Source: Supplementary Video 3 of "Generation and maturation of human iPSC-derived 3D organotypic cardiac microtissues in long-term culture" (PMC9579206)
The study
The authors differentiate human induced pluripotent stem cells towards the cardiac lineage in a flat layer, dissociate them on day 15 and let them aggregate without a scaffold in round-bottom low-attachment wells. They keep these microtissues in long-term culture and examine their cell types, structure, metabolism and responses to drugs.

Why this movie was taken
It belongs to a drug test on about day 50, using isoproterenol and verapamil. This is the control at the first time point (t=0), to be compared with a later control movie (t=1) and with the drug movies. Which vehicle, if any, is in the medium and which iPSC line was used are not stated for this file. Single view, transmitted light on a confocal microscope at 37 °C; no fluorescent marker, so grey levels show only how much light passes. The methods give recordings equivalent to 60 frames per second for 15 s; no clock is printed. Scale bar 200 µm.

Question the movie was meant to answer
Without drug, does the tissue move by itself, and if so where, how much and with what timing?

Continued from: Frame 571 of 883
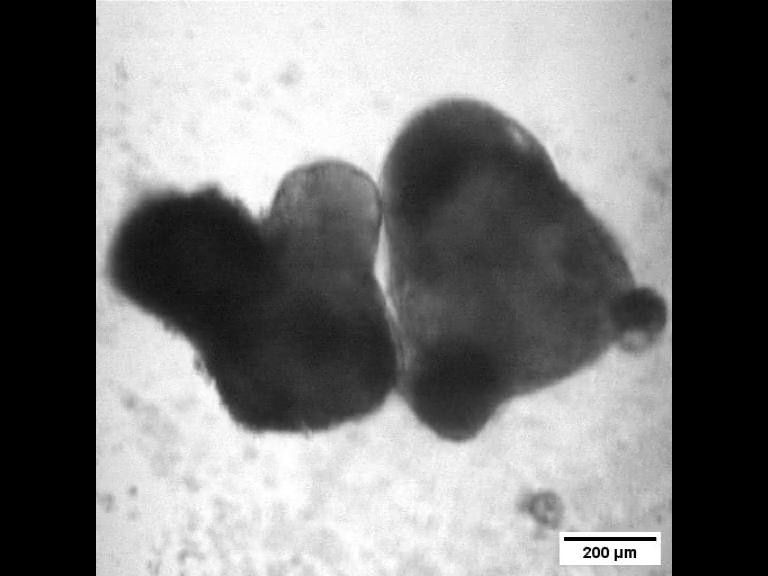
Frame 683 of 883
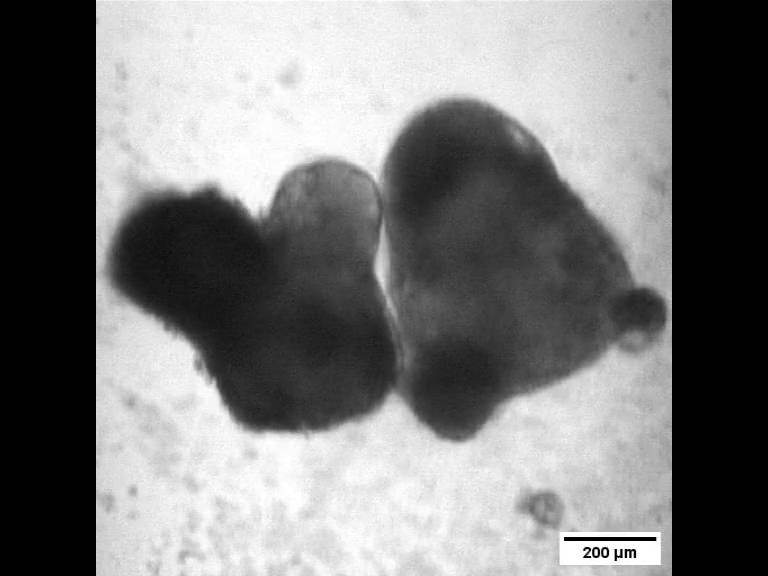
The left microtissue finishes relaxing from its fifth beat and then stays in diastole. Within about 0.3 s the translucent lobe regains the last 2–3 µm of crown height I thought was missing. It then keeps its flat-topped form, with the cleft unchanged, for roughly another 1.5 s, and no extra beat interrupts the rest.

Calcium has probably fallen low enough to leave few myosin heads attached. The lobe returns to the same resting outline after five beats, so no lasting tension or deformation is accumulating at this slow rate. That matters for the drug comparison, because incomplete relaxation would stand out against this baseline.

About 2.3 s have passed since the fifth onset, matching the last two intervals, yet no onset is clear. Pacemaker-like cells are probably close to threshold, so a sixth beat should follow within about 0.2 s if the recent pace holds.

The right body also stays still, again showing no beat of its own timing.

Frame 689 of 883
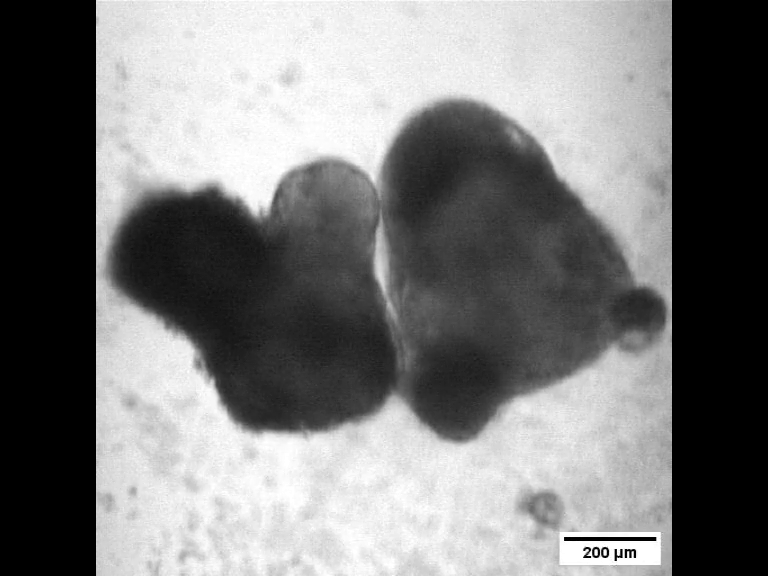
The left microtissue starts its sixth contraction, on time for the recent pace. After a last moment of rest, the translucent lobe's wall withdraws from the cleft by about 4 µm in some 0.07 s and its flat crown becomes a dome. The opaque arm swings over 3 µm toward the lobe and the base's flanks bulge 2–3 µm outward. The fifth interval is about 2.3 s. The last three thus agree closely, and all five average about 2.2 s, or 27 beats per minute. Pacemaker-like cells are probably drifting to threshold at a nearly steady rate, with the short second interval the main exception.

The right body's crown moves about 4 µm toward the lobe and its lower tip nearly 3 µm the other way, while its interior follows as in a rigid turn. Only the bud on its far side hardly moves. The bulk of this body is therefore turning with little visible shortening, and the bud is probably held by the dish or joined loosely enough to be left behind. That leans toward levering by the neighbour's bulging base, though contraction out of the plane cannot be seen. Electrical coupling remains unproven.

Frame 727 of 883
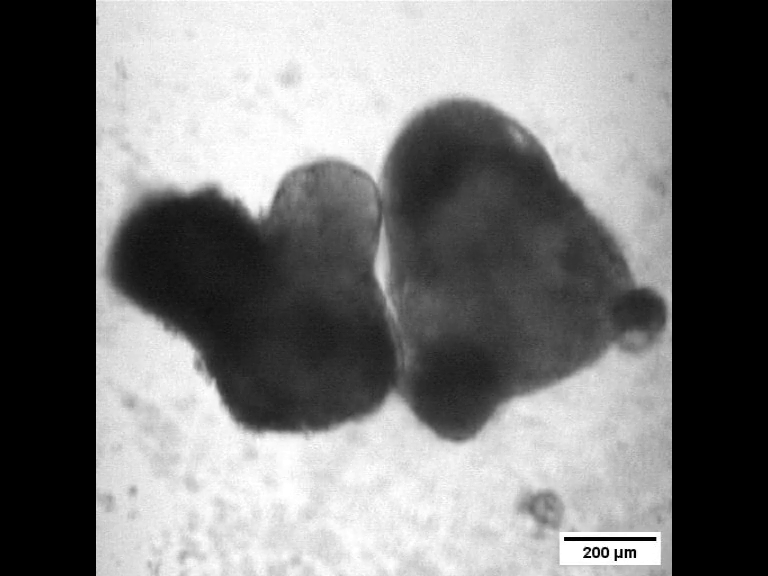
The left microtissue completes its sixth contraction and relaxes into diastole, following the same order as before. About 0.1 s after the last note, the translucent lobe's crown sits some 5–6 µm lower and its wall has started back toward the right body. By about 0.2 s the wall is largely back while the crown is still low; by about 0.3 s most of the crown height has returned. The opaque arm and then the base's far flank return slightly later still. The flat-topped form holds for the remaining 0.3 s.

The lobe's wall recovers first and the base's far flank about 0.1 s later, although all began moving within a frame or two of each other. Tension therefore probably does not fall evenly: calcium may clear earlier in some cardiomyocytes, or the thick base may recoil more slowly. Similar kinetics across beats still suggest that pacing, more than contraction itself, is what varies.

The right body's crown and lower tip swing back by 3–5 µm in opposite directions while its far bud again stays put. Its bulk turns back almost as a rigid piece, on the same time course as its neighbour's relaxation, which fits passive recoil but does not exclude contraction of its own.

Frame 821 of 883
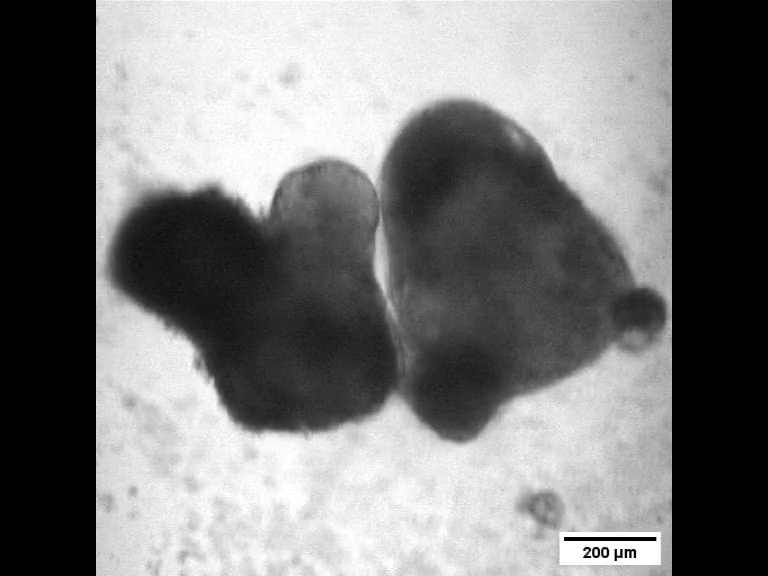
The left microtissue rests for most of this interval and then starts its seventh contraction, again within the expected window. The translucent lobe keeps its flat-topped form for about 1.5 s. Within the last 0.07 s or so its wall withdraws from the cleft by nearly 4 µm and its crown domes, while the opaque arm swings about 3–4 µm toward the lobe and the base's flanks bulge about 3 µm. The sixth interval is about 2.2 s, so all six average about 2.2 s, or some 27 beats per minute. The pace did not keep slowing after the early beats, which fits pacemaker-like cells fluctuating around a stable rate.

The right body's crown moves about 4 µm toward the lobe and its lower tip about 3 µm away, while its far bud moves less than 1 µm. A bright patch on its upper far flank slides along with the crown and does not fade. This gives no sign of muscle shortening there; it fits the bulk of the body turning as one piece, whether levered by its neighbour or driven by contraction that the plane of view hides.

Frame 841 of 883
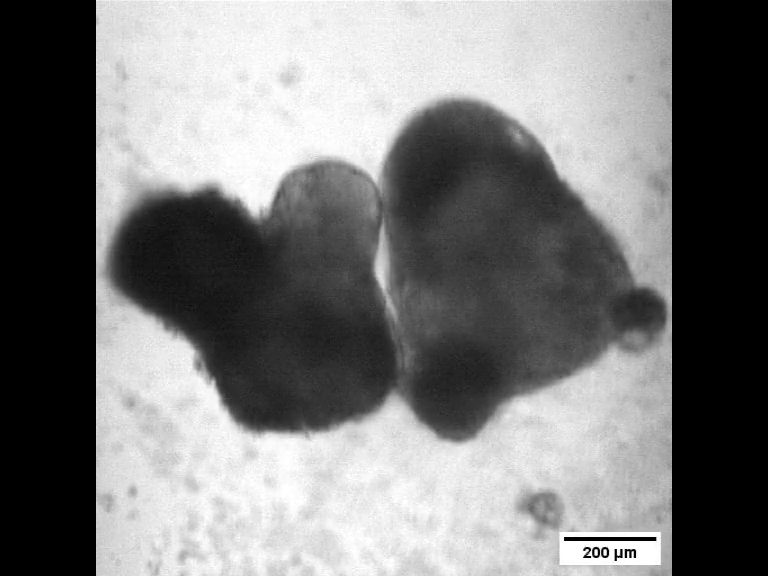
The left microtissue carries its seventh contraction through peak shortening and most of its relaxation in about 0.33 s, completing another cycle like the others. Over the first 0.1–0.15 s the translucent lobe's crown drops by about 5 µm. The crown then recovers most of that height over about 0.2 s, while the wall settles roughly 3 µm nearer the right body and the lobe becomes broad and flat-topped. The opaque arm swings to its furthest, about 5 µm toward the lobe, and comes most of the way back, as do the bulged flanks of the base.

Recovery slower than shortening fits calcium arriving quickly and then being cleared more gradually by pumps and exchangers. The close repeat after six intervals suggests steady excitation–contraction coupling without drug. At about 2.2 s per beat, an eighth should not begin in the remaining 0.7 s.

The right body's lower tip first swings on to about 5 µm from rest, and then tip and crown return together in opposite directions while the bud stays put. Its turn of about one degree unwinds with its neighbour's relaxation, but its own contraction still cannot be separated from levering.

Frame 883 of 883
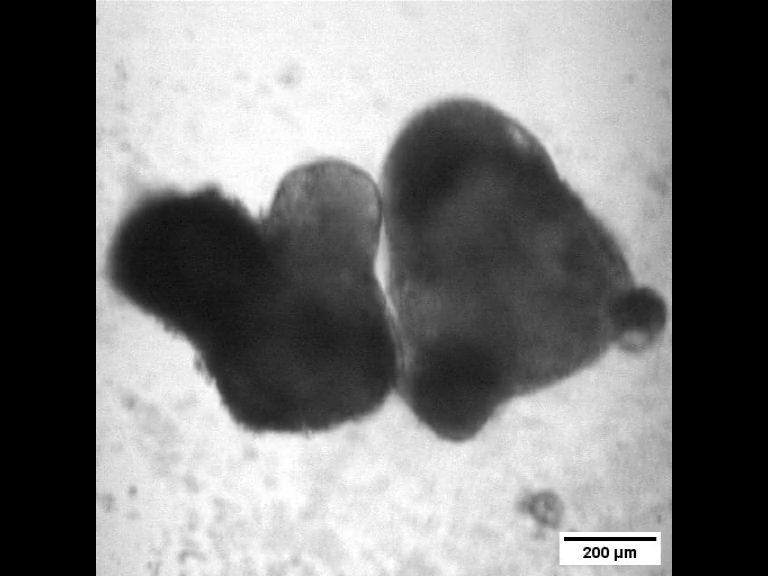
The left microtissue settles into diastole after its seventh beat and ends the recording at rest. The translucent lobe regains the last micrometre or two of crown height early on. Over the rest of the 0.7 s it keeps its flat-topped form and the cleft keeps its width. No early or eighth beat appears, as expected. Calcium is probably low again, while pacemaker-like cells drift toward threshold.

Without drug, this tissue therefore moves by itself: seven brief twitches in about 14.7 s, roughly 2.2 s apart. The displacement is 4–6 µm and is not confined to the lobe: the opaque arm and the base of the left body move nearly as far, and so do the crown and lower tip of the right body. The tissue relaxes fully each time, and spacing varies more than shape. If isoproterenol and verapamil act as expected, rate, amplitude or relaxation should depart from this baseline.

The right body also stays still now. It never beat on its own timing, and in each beat its bulk turned by about one degree with little in-plane shortening. That leans toward levering by its neighbour, but transmitted light cannot exclude electrical coupling with contraction out of the plane. The arm's movement likewise does not prove that it contains muscle.

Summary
These microtissues assembled from dissociated iPSC-derived cells, and at least one contracts without drug. From other work, pacemaker-like cardiomyocytes drift to threshold, gap junctions spread excitation, calcium entry and release drive sarcomere shortening, and calcium removal allows recoil; none of this is measured here. The left microtissue twitched seven times in 14.7 s, with onsets near 0.3, 2.6, 4.4, 6.7, 9.1, 11.4 and 13.6 s: about 2.2 s apart, or 27 beats per minute. In each beat its whole body deformed. The translucent lobe first withdrew from the cleft and domed, then its crown sank about 6 µm; the opaque arm swung about 5 µm toward the lobe, and the base's flanks bulged about 4 µm. All recovered within about half a second. The tissue then rested for well over a second, returning each time to nearly the same outline, so no lasting contracture developed. The right body moved with every beat and as far, its bulk turning by about 1.2°, and never on its own timing.

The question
Yes, the tissue moves by itself, and the movie answers this clearly. Both bodies move, by about 4–6 µm at the lobe, arm, base, right crown and right lower tip; the right body's far bud moves less than 1 µm. Onsets show at frames 23, 157, 269, 407, 551, 689 and 821; shortening and recovery at 165–175, 571 and 841; rest at 359, 519, 683 and 883. Intervals run from 1.86 to 2.39 s (standard deviation about 8% of the mean), so rhythm is roughly regular. Where force arises is answered only partly: one transmitted-light view cannot separate active muscle from passively pulled tissue, or show whether the right body contracts. Seven beats measure variability poorly. In the separate t=1 control the tissue also beat seven times, with intervals from about 1.4 to 2.5 s, so drug effects on regularity need caution.

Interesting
The right body moves with every beat, its crown and lower tip in opposite directions (frames 407, 689, 821). A rigid turn accounts for nearly all of its change and in-plane shortening is about 0.1% or less, whereas the left body clearly changes shape. The simplest reading is that the left base, bulging against the lower contact, levers its neighbour round. Electrical coupling is still possible: neonatal rat cardiomyocyte spheroids fuse into one electrical unit within hours (PMC5929561), and human cardiac spheroids can synchronise through mechanical coupling alone (PMC8313529). I am confident of the turn and its timing, not the cause. Calcium or voltage imaging of both bodies, then separating them or blocking gap junctions, would decide.

All parts set off within a frame or two of each other, but recover over about 0.1 s: the lobe's wall first, then the crown, the arm and the base's far flank. Calcium may clear unevenly, or thick tissue may recoil more slowly. The order is fairly sure, the mechanism a guess. Calcium mapping, followed by troponin staining and sectioning of the same tissue, would test it.

Interval varies by about 8% and crown displacement by only about 2%, so pacing may fluctuate while calcium handling stays steady. This is tentative with six intervals. The rate is slow beside the roughly 1 Hz reported for other cardiac spheroids at 30 days (PMC7033479). Longer recordings with edge tracking, an HCN blocker such as ivabradine, and electrical pacing at fixed rate would separate pacing from contraction.

